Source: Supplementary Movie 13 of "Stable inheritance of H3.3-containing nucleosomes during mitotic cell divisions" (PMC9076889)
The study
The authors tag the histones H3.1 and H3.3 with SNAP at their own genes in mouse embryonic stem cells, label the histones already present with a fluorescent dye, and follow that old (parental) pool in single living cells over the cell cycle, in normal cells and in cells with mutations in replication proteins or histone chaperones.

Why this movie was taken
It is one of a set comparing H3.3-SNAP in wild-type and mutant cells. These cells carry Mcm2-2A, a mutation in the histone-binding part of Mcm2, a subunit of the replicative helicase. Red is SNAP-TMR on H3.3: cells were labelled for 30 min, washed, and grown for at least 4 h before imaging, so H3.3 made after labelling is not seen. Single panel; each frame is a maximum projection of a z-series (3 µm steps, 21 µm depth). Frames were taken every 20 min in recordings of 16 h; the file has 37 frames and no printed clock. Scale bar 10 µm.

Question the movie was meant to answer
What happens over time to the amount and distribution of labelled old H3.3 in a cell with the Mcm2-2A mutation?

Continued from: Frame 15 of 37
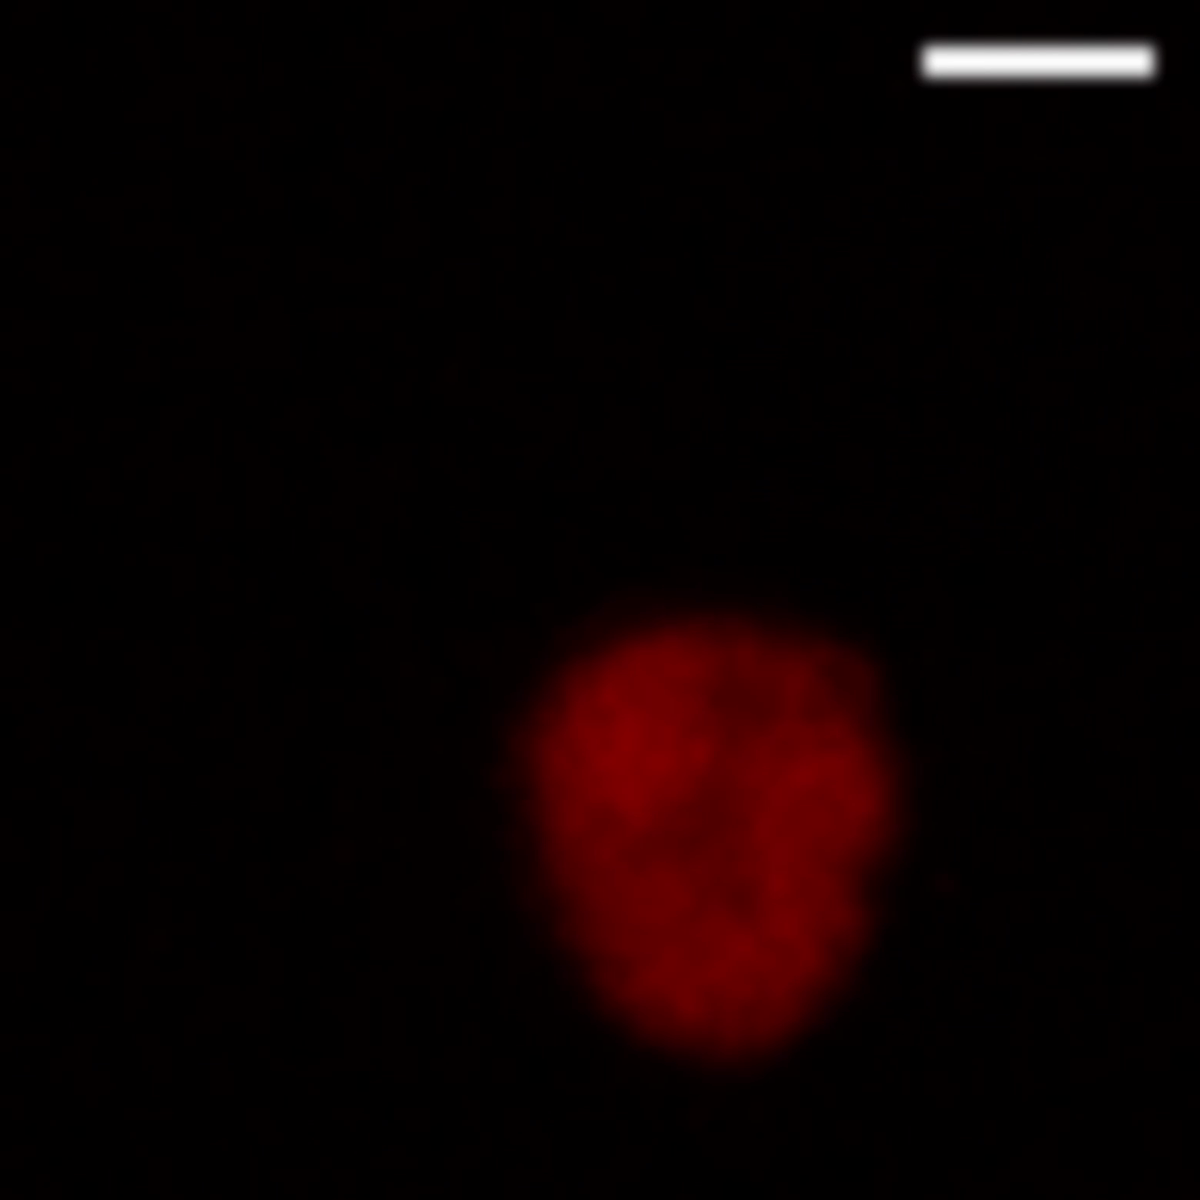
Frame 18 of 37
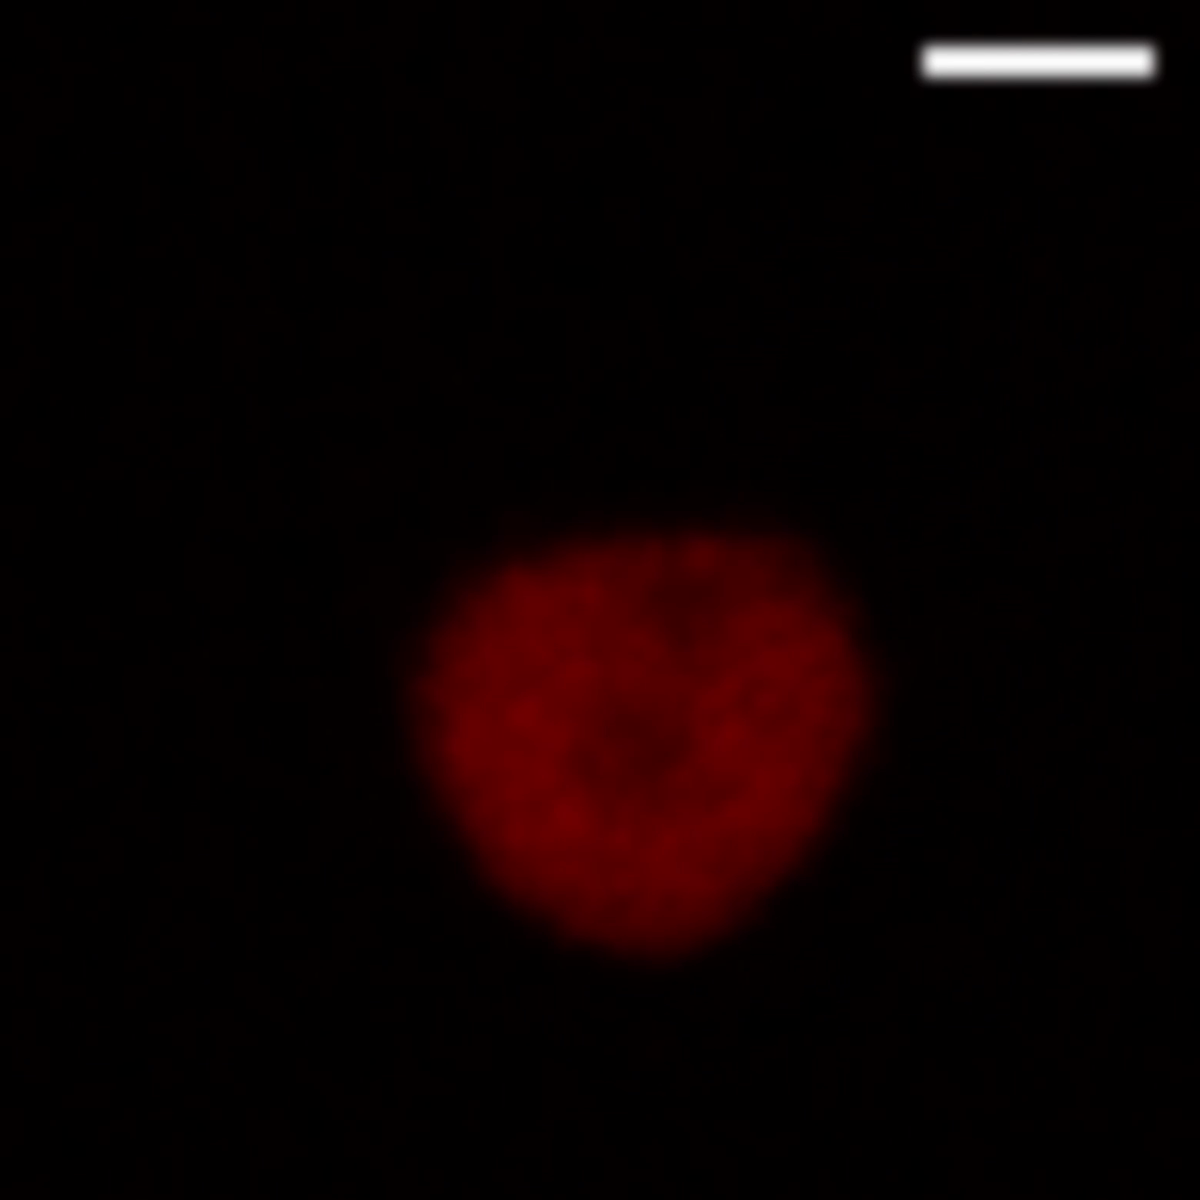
The cell is still in interphase, and its nucleus is squeezed and then released while the chromatin keeps its old H3.3. Over the first 40 minutes the nucleus tapers to about 15 by 20 µm. In the next 20 it reverses direction, travels about 7 µm and broadens to roughly 19 by 18 µm with one flattened side. Such a quick recovery suggests that outside pressure or cytoskeletal tension eased, although dish drift may add to the travel.

The two H3.3-poor patches separate clearly again after the squeeze, one by the flattened edge and one central, which strengthens the case for nucleoli.

The H3.3 signal is about a tenth dimmer across an outline nearly a fifth larger. The nucleus may have flattened or grown, spreading the same pool; this drop therefore needs no loss, though slow bleaching or eviction could accompany it. Faint granular signal touches the nucleus only once in this interval, at 20 minutes. It could be leftover dye in this cell's cytoplasm, a weakly labelled neighbour or debris, and it is far too weak and brief to show H3.3 escaping. No chromosomes have condensed, so sharing between daughters remains untested.

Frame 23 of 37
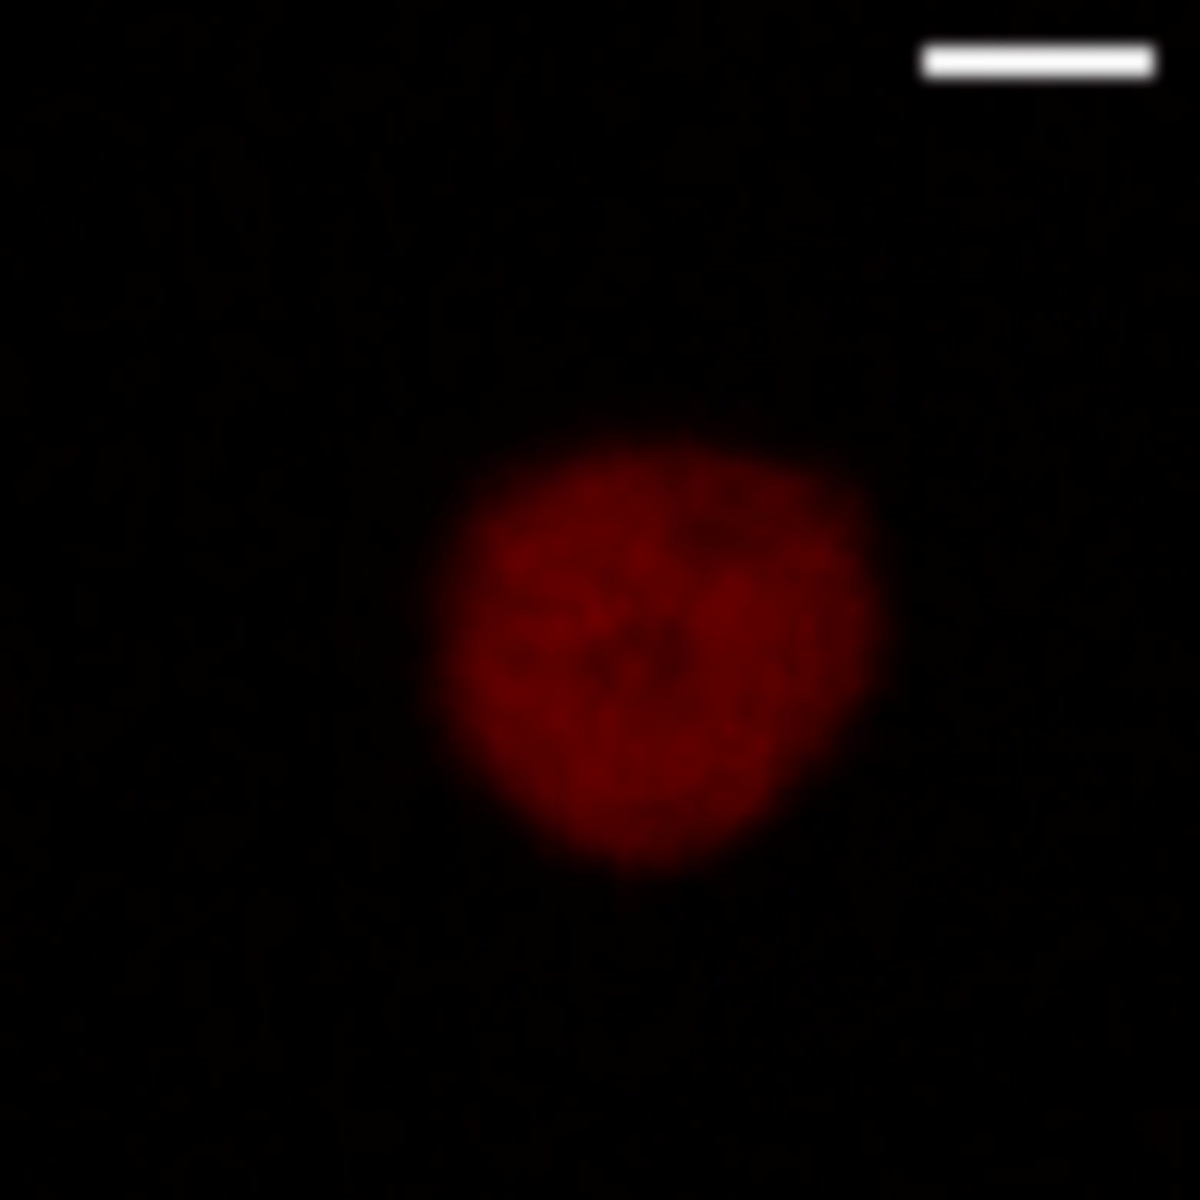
The cell remains in interphase, and its chromatin keeps its old H3.3 while the nucleus is compressed and relaxes again. Over the first 40 minutes the nucleus becomes a smaller, slanted oval and its H3.3 signal brightens slightly. It then broadens to about 18 by 18 µm, moves about 4 µm in the last 20 minutes, and the signal dims again. Since labelled H3.3 cannot be replenished, the brief brightening probably reflects denser packing of the same pool or a change in focus. Part of the dimming I noted earlier is therefore probably geometric too, and the larger outline then was not clear evidence of growth. Slow bleaching or eviction could still lie beneath it.

The H3.3-poor patches blur during the squeeze, reappear distinctly, then soften, as nucleoli would if tilted or deformed.

After more than seven hours without mitosis, most of the pool appears retained. That does not indicate a cell-cycle delay, because an embryonic stem cell cycle usually lasts longer, and the Mcm2-2A effect on sharing remains untested.

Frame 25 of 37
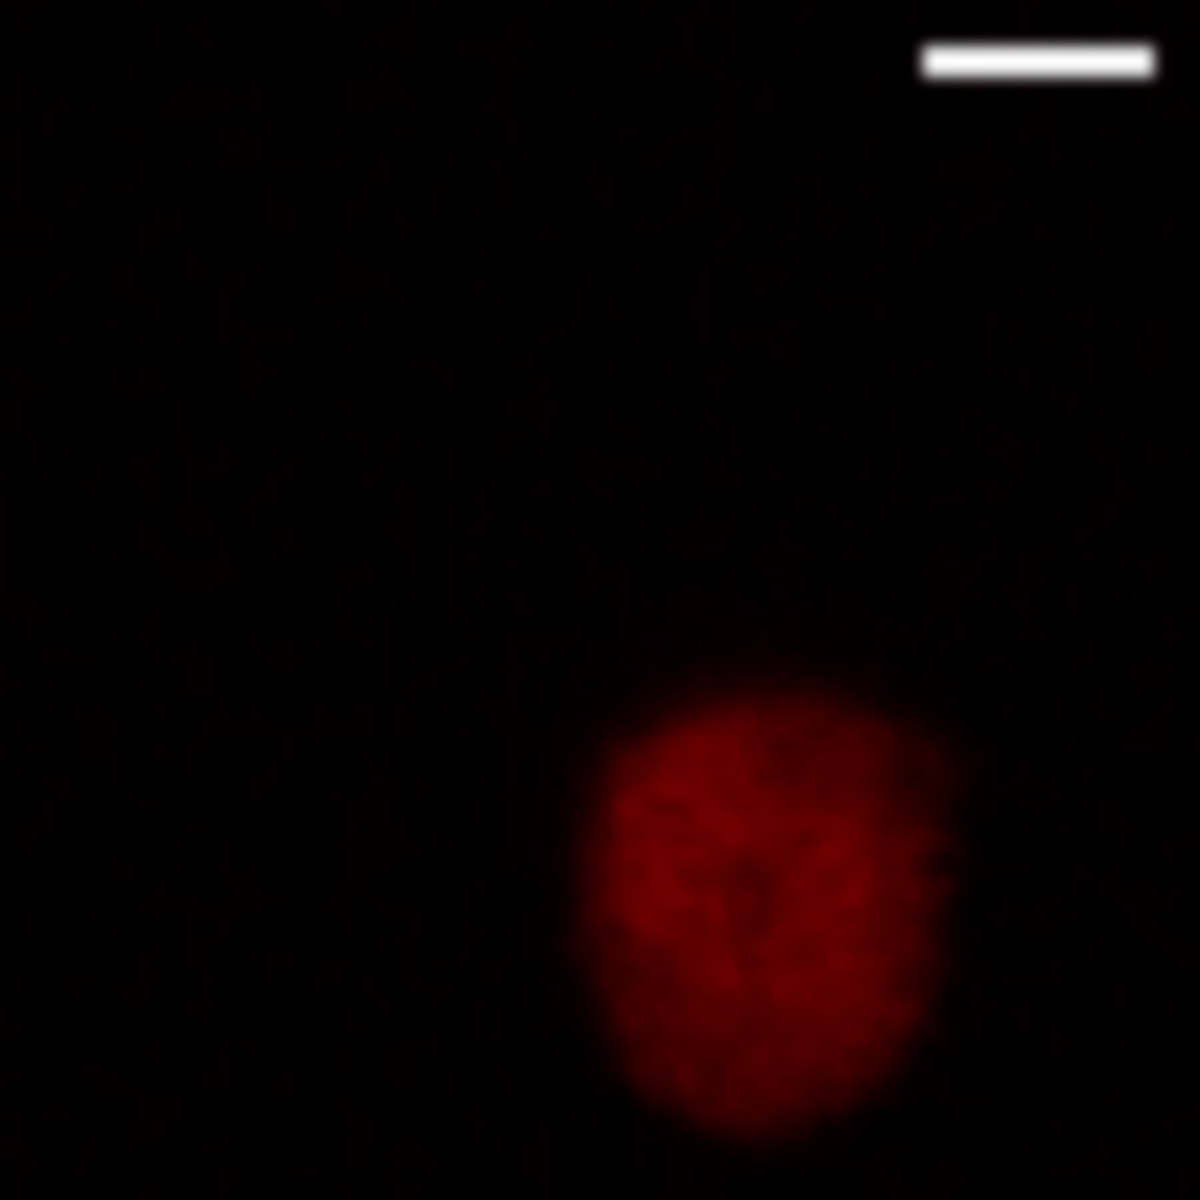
The cell is still in interphase, and its nucleus is first pushed into a lopsided shape, then turned and carried farther than in any earlier interval, with the old H3.3 still held in chromatin. In the first 20 minutes it shifts only about 3 µm, one flank flattens and the nearly round nucleus becomes an oval of about 20 by 15 µm. In the next 20 it reverses, travels roughly 14 µm and swings its long axis by about 65°, while staying about 19 by 15 µm. Cell migration or rearrangement of unlabelled neighbours could do this, but with no labelled neighbour for reference, a dish shift may account for much of the jump; the first reshaping, however, must be local.

The H3.3 signal brightens by almost a tenth as the outline first narrows, fitting closer packing of a closed pool. It then dims again by about 6% with the outline unchanged, so the second change is not packing; a change in focus or nuclear height during the jump is the likeliest cause, with bleaching or some loss possible. The mottling is no coarser, and nothing suggests prophase. The interior H3.3-poor patch narrows and the one near the edge blurs, as deformed or tilted nucleoli might. Sharing between daughters remains untested.

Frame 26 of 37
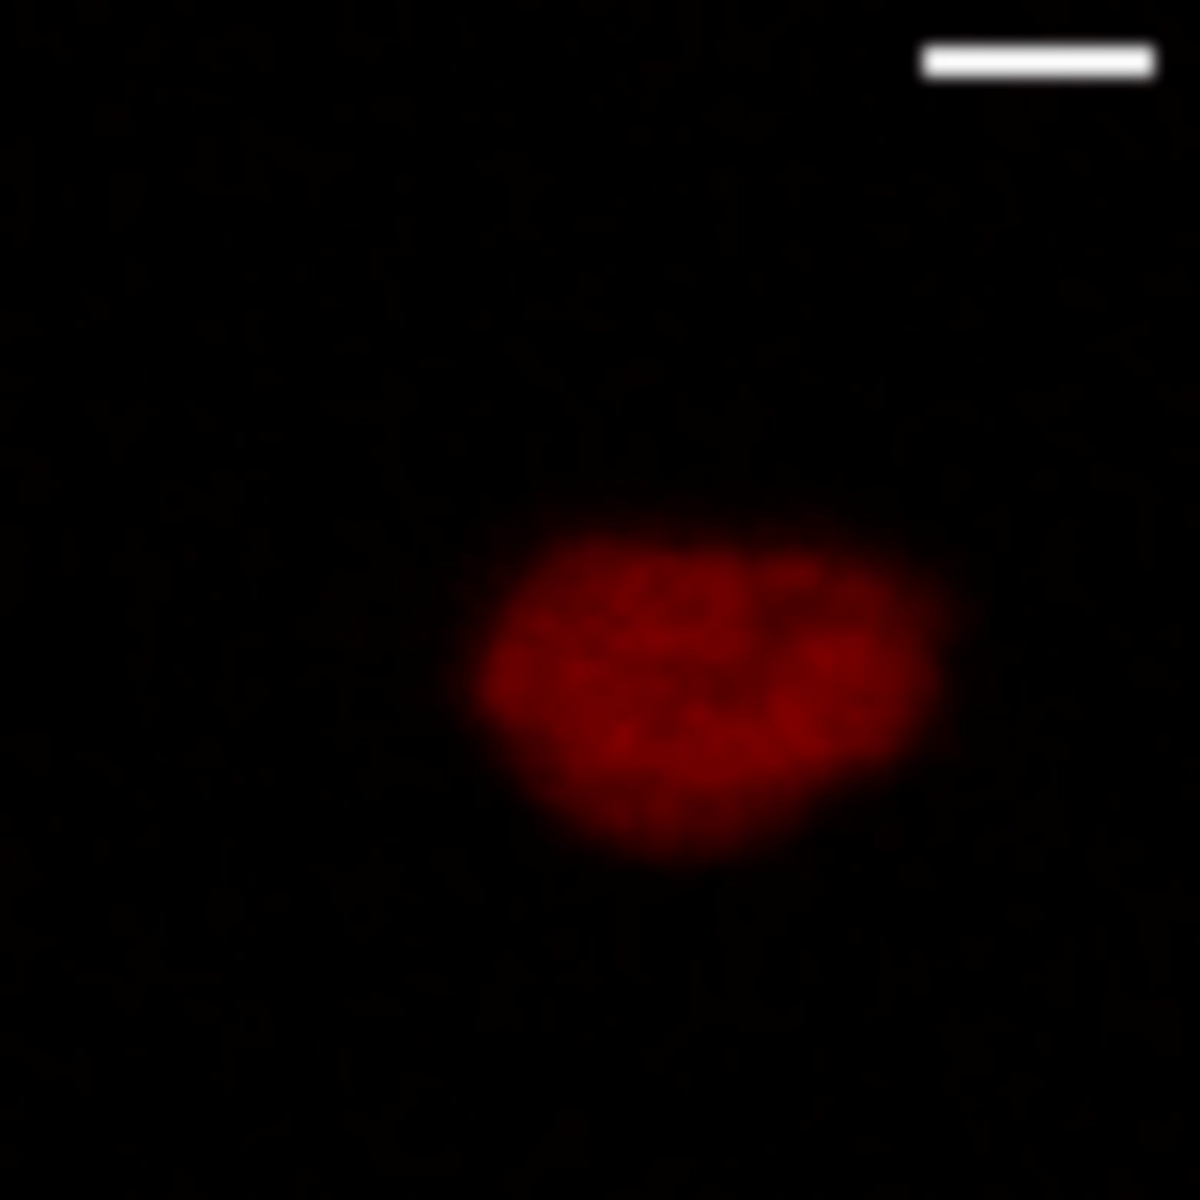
The cell is still in interphase, and its nucleus is turned or squeezed into a new orientation within 20 minutes while its chromatin keeps the old H3.3. The long axis swings by roughly a right angle, and the nucleus becomes about 20 by 13 µm, with one flattened flank and the opposite side bulging. It also travels about 10 µm. A dish shift could add to the travel but cannot turn or narrow the nucleus, so the cell's cytoskeleton or unlabelled neighbours are probably acting on it.

The projected outline shrinks by about 13% and the H3.3 signal brightens by about 15%, as expected if the same pool is packed more closely or seen more edge-on. The H3.3-poor zone now runs from the flattened flank into the interior, consistent with nucleoli viewed from a new angle, though a fold is possible there.

The mottling is slightly coarser. Early chromatin condensation could do this, but so could packing or sharper focus, and no separate chromosomes are visible.

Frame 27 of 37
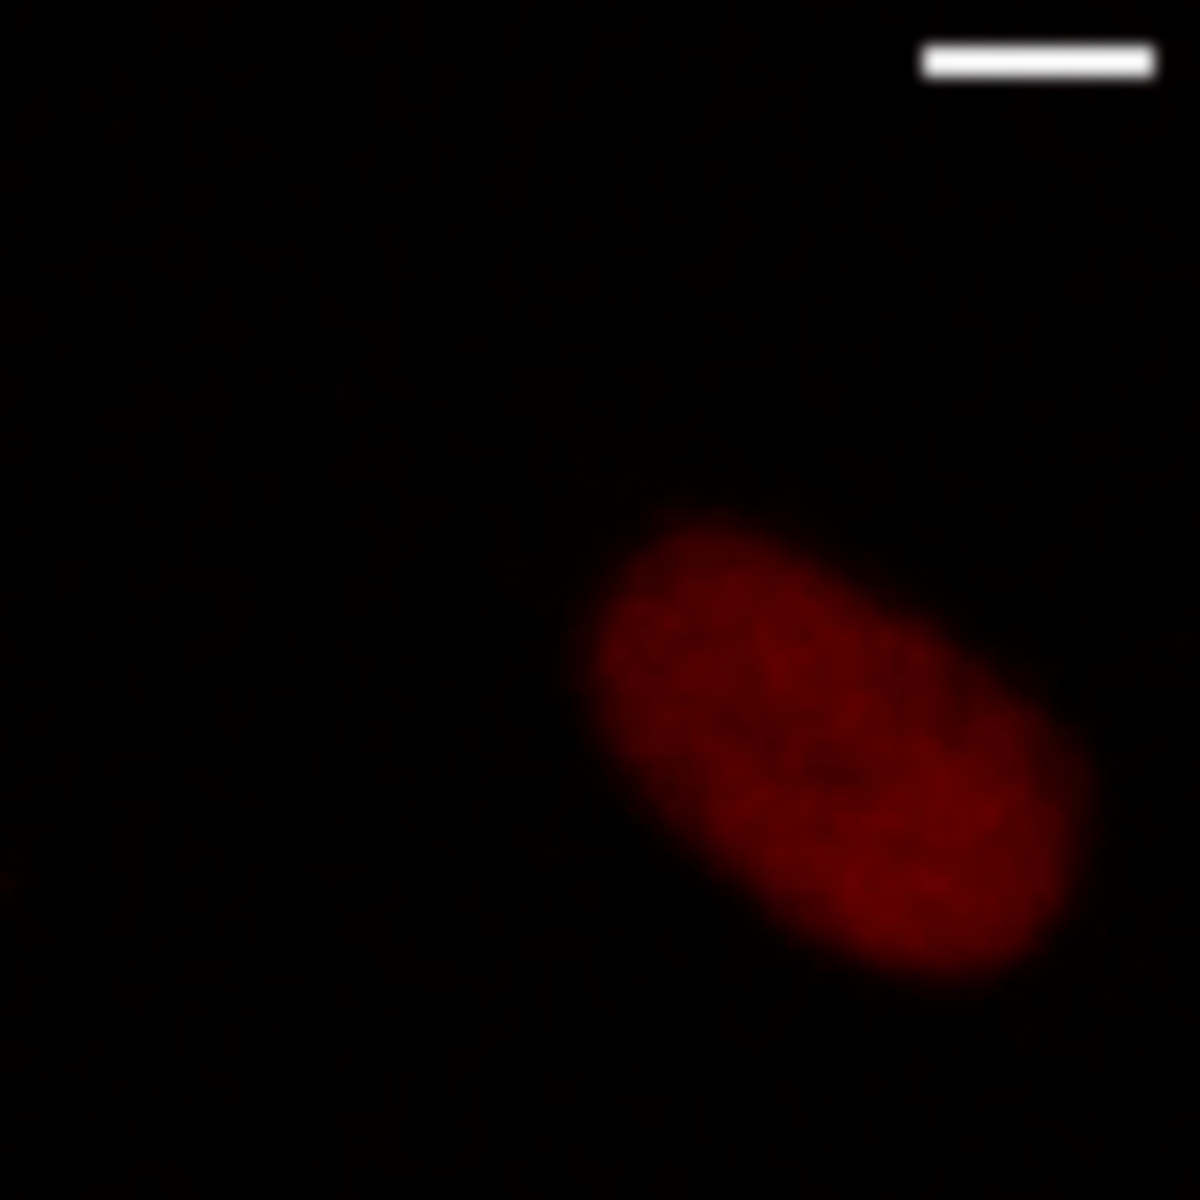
The cell is still in interphase, and its nucleus has been drawn out into a long oval while its chromatin keeps the old H3.3. In 20 minutes the nucleus lengthens from about 20 to roughly 24 µm, stays about 13–14 µm wide, swings its long axis by some 45° and travels about 6 µm. The cytoskeleton of a moving cell, or unlabelled neighbours pressing on its flanks, probably stretches it; dish drift could explain only the travel.

The H3.3 signal dims by roughly a fifth as the projected outline grows by about a quarter. The same pool spread through a longer, probably flatter nucleus would do this, so the dimming need not mean loss, although a focus change may contribute. The H3.3-poor zone shrinks to a faint central patch and a shallow dip near one flank, as tilted nucleoli might.

The mottling has become finer again, so the earlier coarsening was probably packing or focus, not the start of prophase.

